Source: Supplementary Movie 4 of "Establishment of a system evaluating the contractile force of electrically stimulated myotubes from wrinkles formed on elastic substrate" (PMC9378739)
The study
The authors grow myotubes, differentiated from satellite cells of adult mouse extensor digitorum longus muscle, on a Matrigel-coated silicone gel whose surface was hardened with oxygen plasma. The gel is soft enough to deform under cell force, and they test whether its surface deformation can be used to assess myotube contractile force under electrical stimulation.

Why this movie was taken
Other recordings used single pulses at 1 Hz; this one uses high-frequency stimulation, 20 mA at 100 Hz, 2 ms pulses, for 3 s per cycle, delivered through carbon electrodes. It is a single-panel, label-free phase-contrast view (grey levels, no fluorescent marker). No drug treatment is stated. The methods give 200x magnification and acquisition at 16 frames per second; whether this file plays at that rate is not stated. No clock, scale bar or stimulus marker is seen in the first and last frames, so the stimulation times are unknown.

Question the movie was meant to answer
How do the myotubes and the surrounding gel surface behave over time under high-frequency stimulation?

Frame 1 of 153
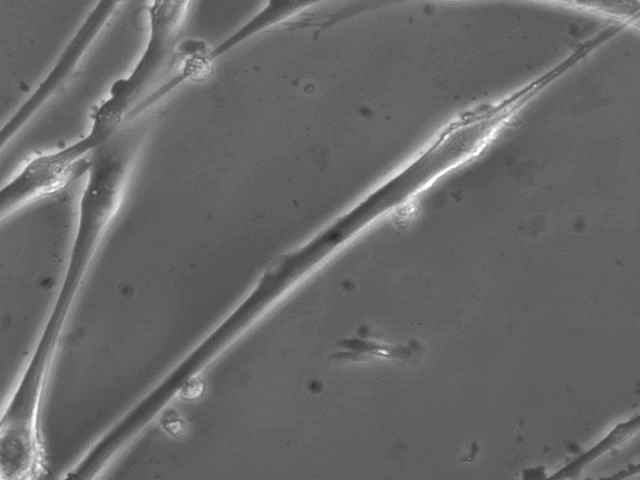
These long cells are skeletal myotubes, multinucleated fibres made by fusion of satellite-cell-derived myoblasts. A single myotube crosses the field as a straight, slender cable that widens near one end before narrowing into a fine tail, a shape that suggests it is anchored far apart and held under tension. Neighbouring myotubes cross or touch one another, and small rounded cells, probably unfused or dying, cling to their flanks.

In skeletal muscle generally, a pulse depolarises the membrane, voltage sensors in the membrane open ryanodine receptors, and calcium leaves the sarcoplasmic reticulum. Calcium binds troponin, freeing actin for myosin, and SERCA pumps then take it back up. At 1 Hz each twitch can relax; at 100 Hz pulses arrive every 10 ms, faster than calcium is cleared, so twitches should fuse into a tetanus. Adhesions would pass that force through the Matrigel to the stiffened gel skin, which should shift or buckle if pulled hard enough.

For now the gel around the main myotube looks smooth, with no obvious wrinkles, and the specks scattered over the field can serve as position references. The myotube is probably at rest, but one still frame cannot exclude steady tension, and no cross-striations are resolved to show how mature its sarcomeres are.

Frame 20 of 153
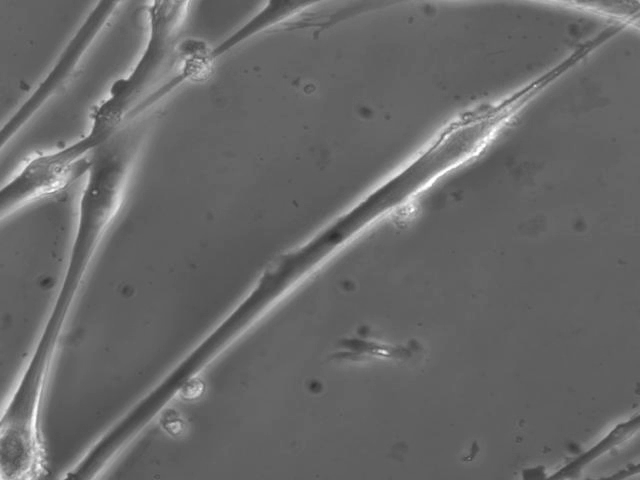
The myotubes stay mechanically quiet over this stretch. The main myotube keeps its length, its widened region and its fine tail, the rounded cells on its flank hold their places, and the specks on the gel neither converge nor drift, so no new force is reaching the surface.

Cultured myotubes often twitch spontaneously, but none here does, so calcium in these cells is probably low and steady, with troponin-tropomyosin keeping most myosin off actin. The simplest reading is that the 100 Hz train has not yet begun. A fused tetanus already at its plateau could also look motionless, and the smooth gel makes that less likely without excluding it; a later shortening or relaxation would decide between them. Any resting tension in the cable is being balanced by its adhesions and the elastic gel. This gives a stable baseline for judging later movement.

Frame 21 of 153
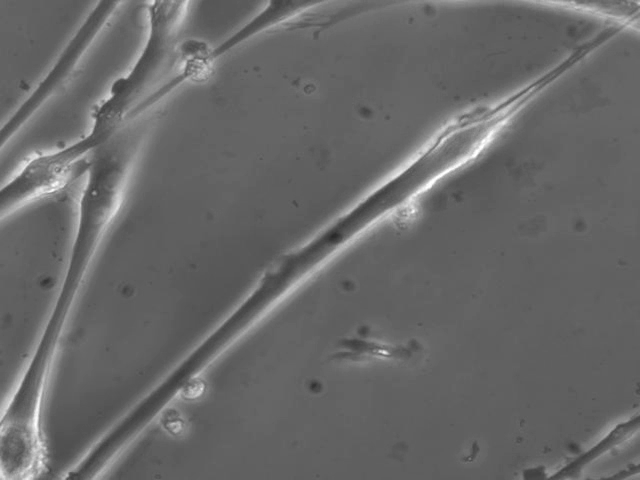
The main myotube begins to contract here. Within one frame, its widened end and tail slide back toward the middle of the fibre while the shaft edges the opposite way, so the cell is shortening rather than drifting; its beaded outline smooths and its tail resolves into two more distinct strands. The neighbouring myotube's foot slides along its own axis by nearly as much, and faint folds probably already line the gel in the crook of the knotted junction. A shared onset fits field stimulation better than a spontaneous twitch in one cell, so the 100 Hz train has probably just started. A focus shift would not produce such opposed movements.

If playback matches the 16 Hz acquisition, one frame spans about six pulses, enough for calcium release to start cross-bridge cycling and for twitches to begin summing. Within the main cell, movement is greatest in the tail, perhaps because it yields more than the rest of the cable. Specks on the open gel move far less, so little deformation has spread beyond the cells. This abrupt onset supports the earlier reading of rest rather than a tetanic plateau.

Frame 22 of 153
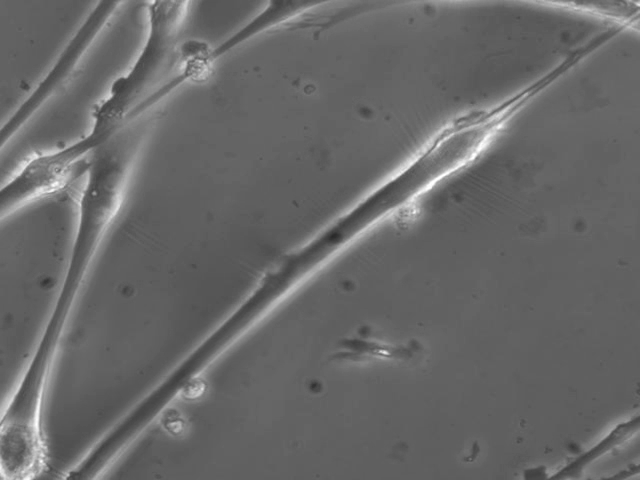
The myotubes are now pulling hard enough to buckle the open gel. Fine parallel wrinkles appear on both flanks of the main myotube's widened end, with fainter sets farther along it, and they run across its long axis. That orientation fits active shortening: adhesions carry actomyosin force into the Matrigel, compressing the surface lengthwise beneath the fibre. In other cells on plasma-hardened silicone, wrinkles run perpendicular to the force and need a critical strain to form (PMC9010416), which could explain why the cell moved before these wrinkles showed.

Shortening is speeding up. The widened end's displacement more than doubles and the tail's roughly triples, while the shaft slides the opposite way; the two converge where the widened end narrows into the shaft, close to the strongest new folds. Because the tail slides farther than the widened end, that stretch of the cell is shortening too, whereas the outermost tail, near its crossing with another myotube, lags and is probably being stretched. Wrinkles also appear beside a neighbouring myotube, supporting a shared electrical trigger. Distant gel specks shift less than a tenth as far as the tail, so deformation remains mostly local. One frame cannot separate a first twitch from a fused tetanus.

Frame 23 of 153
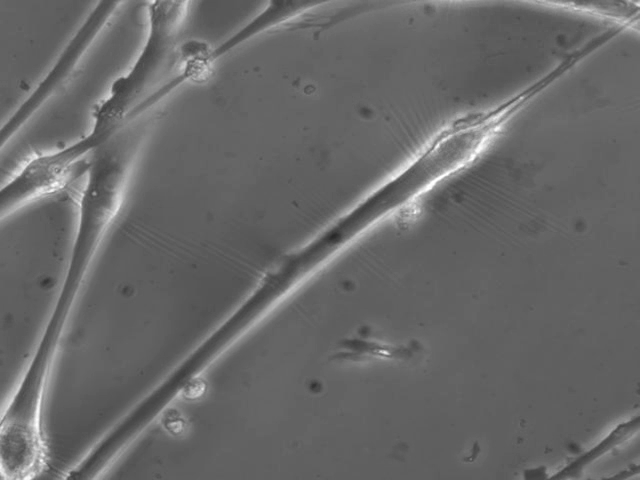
The myotubes are still building force, and the gel's compressed zone is spreading outward. Around the main myotube's widened end, the wrinkles lengthen, multiply and sharpen on both flanks. That end slides about a fifth farther toward the fibre's middle and the tail about two-fifths farther, both in smaller steps than the last, so shortening continues but has begun to slow. Wrinkles beside the neighbouring myotube now run across the open gel to meet those at the main myotube's midsection. Both cells are shortening along their own lengths, so their compression fields probably overlap there and the stiff skin folds as one sheet. Deformation is therefore no longer confined to the cell margins, as it mostly was one frame ago.

If playback is 16 Hz, about 12 pulses have arrived since the first movement. Continued growth fits calcium staying high between pulses and twitches summing, with cross-bridges progressively stretching the cell's elastic elements and adhesions. A single slow twitch still rising, or a lagging viscoelastic gel, could look similar; a sustained plateau would favour tetanus.

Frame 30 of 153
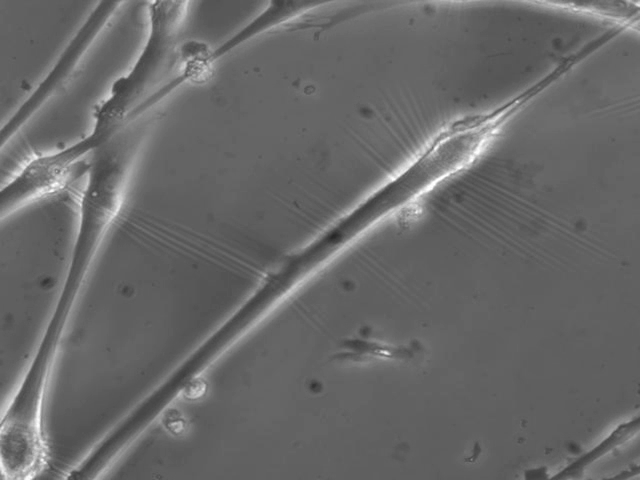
The myotubes are holding their contraction and still adding to it, with no sign of relaxing. The main myotube's widened end slides about a quarter farther toward the fibre's middle and its tail nearly a third farther, in steps that shrink frame by frame, while the wrinkles on both flanks lengthen, sharpen and multiply, and new ones fill in along the shaft. The folds bridging to the neighbouring myotube deepen too, so both cells remain active together. By the end of this stretch the contraction is approaching isometric, with cross-bridge force increasingly balanced by adhesions and the elastic gel.

At 16 Hz playback this interval spans about 0.4 s and some 44 pulses. Continuous growth without a dip makes a single twitch less likely and favours a fused tetanus, with calcium probably kept high enough for troponin to stay activated. Cell movement and wrinkle growth slow together, as if nearing a plateau. Because they slow together, the movie cannot separate a last rise in force from viscoelastic creep of the gel under nearly constant force.

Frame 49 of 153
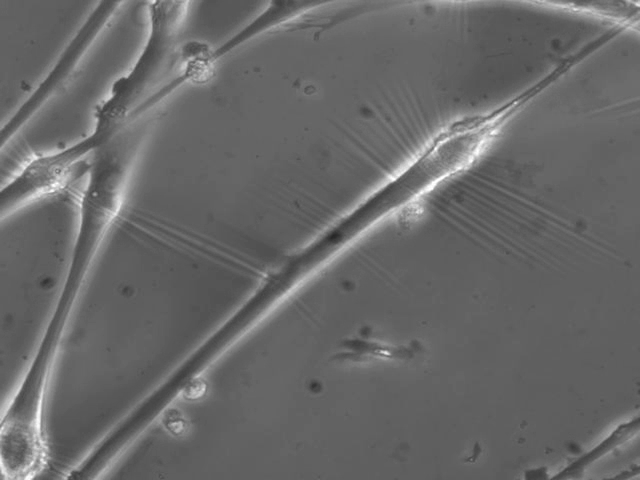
The myotubes now hold a sustained contraction, the plateau earlier notes said would favour a fused tetanus. The main myotube's widened end and tail creep only about a tenth farther, mostly in the first half of the interval, and neither they nor the wrinkles show a rhythmic dip. At 16 Hz playback, about 1.75 s have passed since the first movement, longer than a typical twitch and still within a 3 s train. SERCA is probably still outpaced by calcium release, so cross-bridges keep cycling while the cell's length stays nearly fixed.

The gel, however, is still rearranging. Folds around the widened end gain about a third in contrast and lengthen, while those bridging to the neighbouring myotube gather into fewer, coarser ridges and some fine ones along the shaft's far flank fade. Faint wrinkles beside the myotube at the field's upper edge also become clearer. With the cell so nearly steady, this mixed change probably reflects slow viscoelastic relaxation and strain concentrating into fewer folds, though small local shifts in force are possible. Wrinkle length alone is therefore an imperfect readout of instantaneous force.

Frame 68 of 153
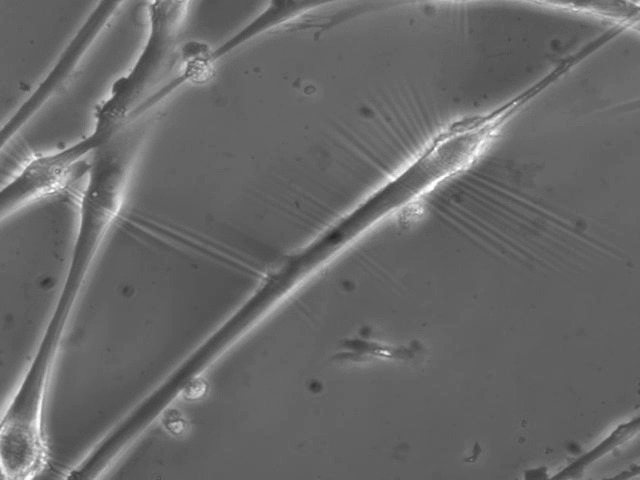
The myotubes hold their tetanus through this interval with almost no further movement. The main myotube's widened end, tail and flank stay in place, and its folds persist without pulsing or retracting. At 16 Hz playback, about 2.9 s have passed since the first movement, so a 3 s train should be about to end. Nothing yet shows fatigue: calcium release and ATP supply are probably still enough to keep cross-bridges cycling, although a modest loss of force could be hidden by a lagging gel.

The gel changes only subtly. Folds on the flanks of the widened end stay strong, those along the midshaft reach slightly farther out, and a separate pair beyond the tail gradually fades. With the cell so still, this mixed pattern again fits slow redistribution of strain in the skin better than a uniform rise or fall in force. If the train does stop, the speed of unfolding will reflect both calcium reuptake by SERCA and the gel's elastic recoil.

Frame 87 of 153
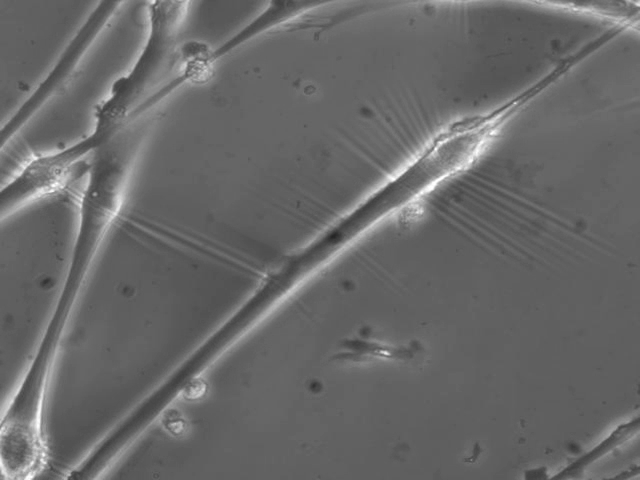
The myotubes are still contracted, but their grip on the gel seems to be easing very slightly. The main myotube's widened end and tail do not slide back, while the outer tips of the folds on both flanks gradually retreat and the faint pair beyond the tail keeps fading. The bridging folds persist, and those on the midshaft's far flank hold or reach slightly farther. This slow, uneven loss could reflect a small decline in force, as calcium release or cross-bridge output begins to sag, or continued viscoelastic relaxation of the gel under nearly constant force; the still cell outline slightly favours the gel.

At one frame per 1/16 s, about 4.1 s have passed since onset, yet no abrupt relaxation marks the end of a 3 s train. The earlier timings are therefore doubtful: the file's frames may be more closely spaced than 1/16 s, or the train lasts longer than stated. Very slow calcium removal after the train is possible, but fits less well with so little unfolding.

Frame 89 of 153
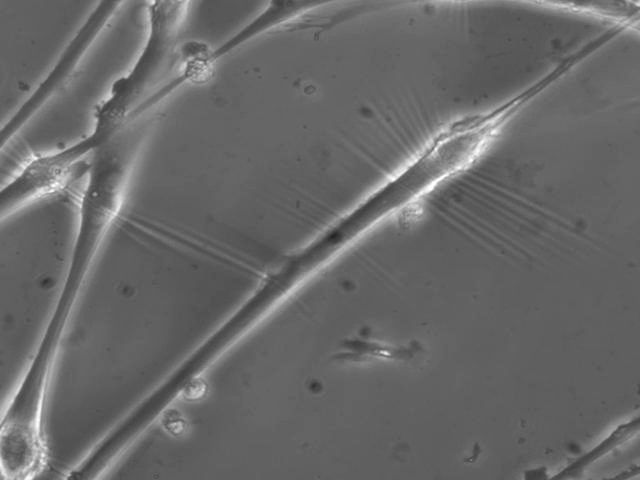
The myotubes are probably starting to let go. Over two frames, the main myotube's folds shorten and lose contrast together, mostly in the second step. Their outer tips draw back on both flanks of the widened end, and the folds bridging to the neighbouring myotube soften slightly. The cells move as well: the main myotube's widened end and tail slip outward by about 4% of their inward travel, and the neighbour's foot by about an eighth of its own. This shared retreat is quicker than the earlier drift and fits falling force better than strain merely shifting between folds.

If the train has just ended, calcium release would stop, SERCA would lower cytosolic calcium, and troponin-tropomyosin would again block cross-bridge binding. Most of the shortening is still held, so considerable tension probably remains; an abrupt start shared by two cells makes fatigue less likely without excluding it. If this marks the end of a 3 s train, the 68 frames since onset imply about 23 frames per second, so the earlier 16 Hz timings would be too long. Continued unfolding would confirm relaxation.

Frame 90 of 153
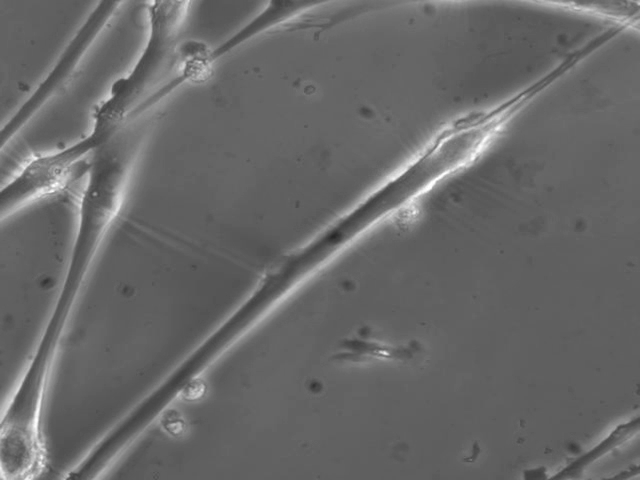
The myotubes are now clearly relaxing. Within one frame, most folds around the main myotube collapse to faint stubs, and its widened end and tail slide outward along the fibre, giving back nearly a third of their inward travel. The cell is lengthening as well as the gel flattening, so contractile force has really fallen. The neighbour's foot has now given back more than half of its travel and the bridging folds fade at the same moment, a shared release that fits the end of the pulse train better than fatigue, which would probably be slower and less synchronous.

With release stopped, SERCA is probably clearing calcium, letting troponin-tropomyosin block new cross-bridges as attached ones let go. The stretched outermost tail and the compressed gel then pull the cell back toward its resting length. The folds have collapsed much further than the cell has lengthened: about two-thirds of the main myotube's displacement remains. That is expected if the skin flattens as compression nears the buckling threshold, so the loss of folds overstates how far force has fallen and does not show that the gel has recovered elastically.

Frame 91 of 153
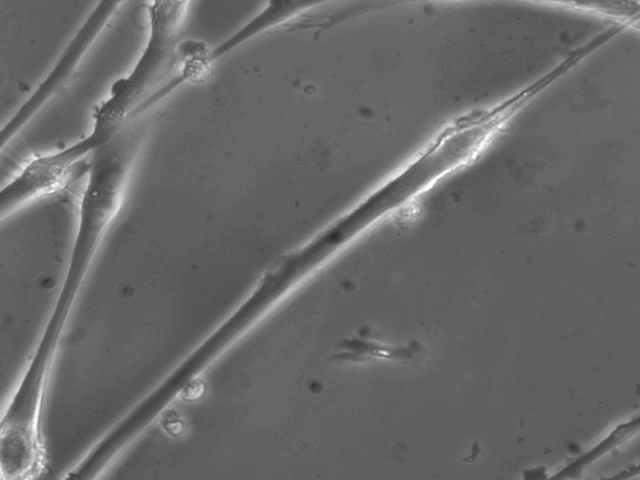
The myotubes are still relaxing, and the main one is only about halfway back. The last folds on both flanks of the main myotube vanish in this single frame, as do nearly all of those bridging to the neighbouring myotube, while the widened end and its flanking rounded cell slide farther outward. This outward step is about half the previous one, so release is slowing, yet nearly half of the widened end's and tail's inward travel remains. SERCA is probably still lowering calcium and cross-bridges detaching, or the gel and cell are recovering viscoelastically.

The folds disappear at about the same tail displacement at which the first ones rose at onset. That suggests a buckling threshold near half of the full contraction: below it the skin lies flat though the cell is still displaced. A smooth gel therefore does not mean zero force or full recovery.

Short wrinkles persist beside the knotted junction of neighbouring myotubes, almost as contrasted as during the hold, perhaps from slower relaxation or steady tension there.

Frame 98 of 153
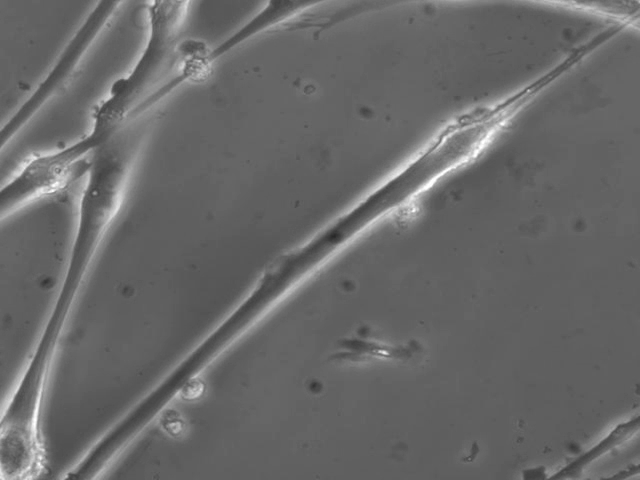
The myotubes have stopped wrinkling the gel but are still lengthening. The main myotube's widened end and tail keep creeping outward in ever smaller steps, and a little under a third of their inward travel remains. The short wrinkles that persisted beside the knotted junction of neighbouring myotubes are now gone, so they marked slow relaxation there, not the steady tension the last note allowed for. Those cells may clear calcium more slowly, or they may have started from a higher local force and taken longer to fall below the gel's buckling threshold.

No new twitch or after-contraction appears, so SERCA has probably returned most calcium to the sarcoplasmic reticulum, leaving troponin-tropomyosin to block most cross-bridges. Specks on the open gel are also still drifting back toward their starting places, so the slow phase is shared by cell and substrate. It could be viscoelastic recovery after a long hold, a little residual active tension, or both. The gel near the cell has flattened without lasting folds and the adhesions seem to have held.

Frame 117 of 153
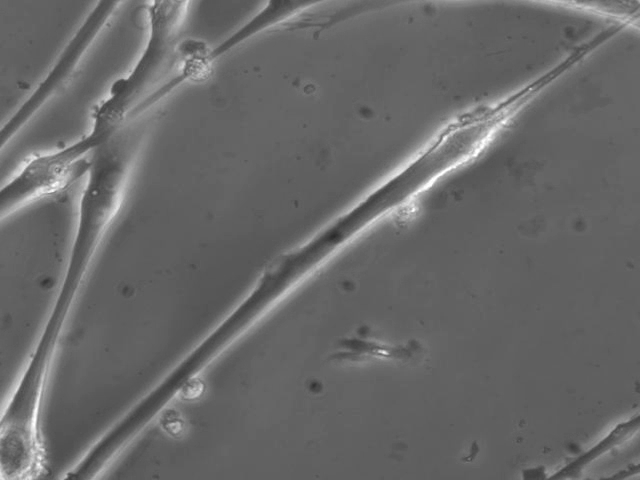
The myotubes show no new contraction, but the main one is still slowly lengthening. Its widened end and tail creep outward so gradually that no single step stands out; over this stretch the inward displacement still held falls from a little under a third to about a fifth of its peak. The shaft and the neighbour's foot creep back as well, the knotted junction is quiet, and the gel between the cells remains smooth. Mechanical relaxation therefore has two phases, a release over a few frames and a much slower recovery.

No spontaneous or rebound twitch follows the contraction, so cytosolic calcium is probably near or below the level that activates troponin, although calcium is not measured here. The slow phase more likely reflects viscoelastic recovery of cell and gel after a long hold, but a small, decaying active tension would look the same. The pumps may still be refilling the sarcoplasmic reticulum and restoring ion gradients, work that would not show as movement. This quiet supports the view that the cells contracted because they were driven from outside. A second train would be needed to test whether they recover full strength.

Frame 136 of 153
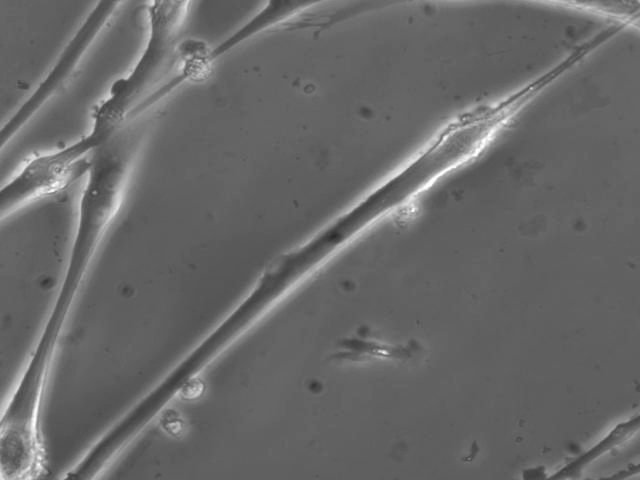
The myotubes remain free of contraction, and the slow recovery is nearly spent. The main myotube's widened end and tail creep outward only slightly more, still holding roughly a sixth of their peak displacement, the shaft is almost back where it started, and the gel stays free of folds. About 45 frames have passed since the last folds beside the main myotube vanished, about two-thirds as long as the contraction itself, without a twitch or slow re-tightening. Calcium is therefore probably staying near or below the level that activates troponin, and the contraction seems not to have left these cells mechanically irritable or in progressive contracture.

No second train has visibly begun, so whether the cells can repeat this force is still untested. The steady outward creep without a sudden jump suggests that the adhesions are carrying the remaining tension without abrupt failure, although tension too weak to buckle the skin would not show as folds.

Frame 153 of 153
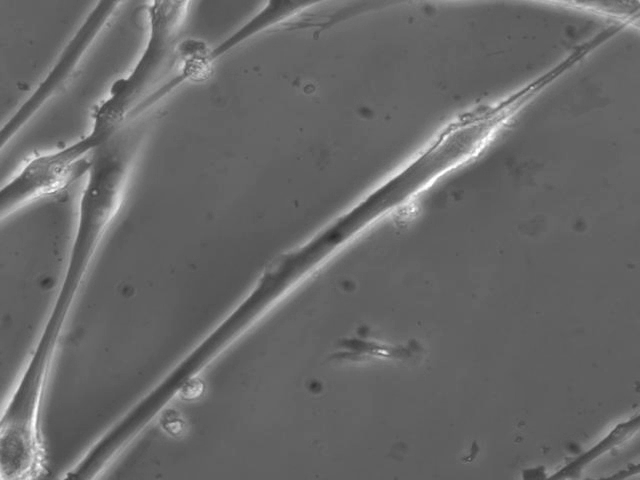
The myotubes stay free of contraction to the end of the movie, but the main one has not returned completely. Its widened end and tail still creep outward very slowly and end displaced by about an eighth to a seventh of their peak travel, whereas the shaft and the specks on the open gel are nearly back at their starting places. About 62 frames have passed since the last folds beside this cell vanished, nearly as long as the contraction itself, so cytosolic calcium has probably stayed near or below the level that activates troponin. The leftover shortening could be slow viscoelastic recovery, a trace of active tension or a slight slip of adhesions; the movie ends before separating them.

The movie therefore captures one cycle: a shared onset, a held contraction that buckled the gel skin, a fast release, and a slow recovery that is almost complete. The sustained hold without pulsing fits a fused tetanus, although neither calcium nor the pulses themselves were recorded. The folds vanished with about half of the main cell's displacement left, so they report strong contraction well, but not force below the buckling threshold. No second train is seen, so fatigue and repeatability remain untested.

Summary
Electrical pulses probably depolarise these myotubes and release calcium, letting myosin pull on actin; adhesions then pass the force through Matrigel to the gel's stiff skin, which buckles across the fibre's long axis. Calcium and pulses were not recorded. The cells rest through frame 20, move together at frame 21 and wrinkle the open gel at frame 22. The main myotube's tail and widened end reach about nine-tenths and over four-fifths of their final inward travel by frame 30, then creep to a plateau with no pulsing. Folds grow, then slowly rearrange, to frame 87. This sustained hold fits a fused tetanus; in a companion recording, evidently at 1 Hz, folds rise and vanish within about five frames. Release starts at frame 89; folds mostly collapse at 90 and disappear beside the main myotube at 91, when nearly half of its displacement remains. Wrinkles at a neighbouring junction outlast them but are gone by frame 98. Slow recovery continues to frame 153, with about an eighth to a seventh of the displacement left. The contraction spans about 68 frames: 4.3 s at 16 frames per second, 3.6 s at the roughly 19 frames per second implied if the companion was paced at 1 Hz, or 3 s at about 23.

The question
Under presumed high-frequency stimulation, myotubes contract together, hold, release quickly and then recover slowly; the gel wrinkles, stays wrinkled, and flattens well before the main cell is fully back. The movie answers this clearly for one cycle: compare rest (frame 1), fold growth (22–30), hold (49–87), release (89–91) and slow recovery (98–153). It answers only partly on mechanism and timing, because no stimulus marker, calcium signal or confirmed frame rate ties the hold to the 100 Hz train. Folds track strong contraction and release, but they rearrange while the cell is steady and vanish below a buckling threshold, so their length alone is not a complete force measurement. Repeatability and fatigue are untested.

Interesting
First, the main myotube's folds appear at onset and vanish at release near the same displacement, about half of the peak, and the cell then takes more than 60 frames to creep most of the way back. The threshold behaviour is fairly clear; whether the slow phase is gel viscoelasticity, cell mechanics or residual calcium is not. Tracking beads in the gel with calcium imaging after short and long trains, and killing force with a myosin inhibitor, would separate these.

Second, wrinkles beside the junction survive at frame 91, after the main myotube's folds have gone. Slower calcium clearance, greater starting force or a locally lower buckling threshold could explain it. The delay is clear, its cause uncertain; calcium imaging with traction microscopy, with and without partial SERCA inhibition, could separate these.

Third, the strongest folds fan from where the main myotube's widened end slides one way and its shaft the other, and folds also bridge to the neighbour (frame 23) and coarsen into fewer ridges by the hold. Folds probably mark where movements converge and strain fields meet, rather than where most force is made; I am fairly confident of the convergence, but not that either cell senses the other. Stimulating one cell optogenetically while imaging beads and calcium in both would test this.

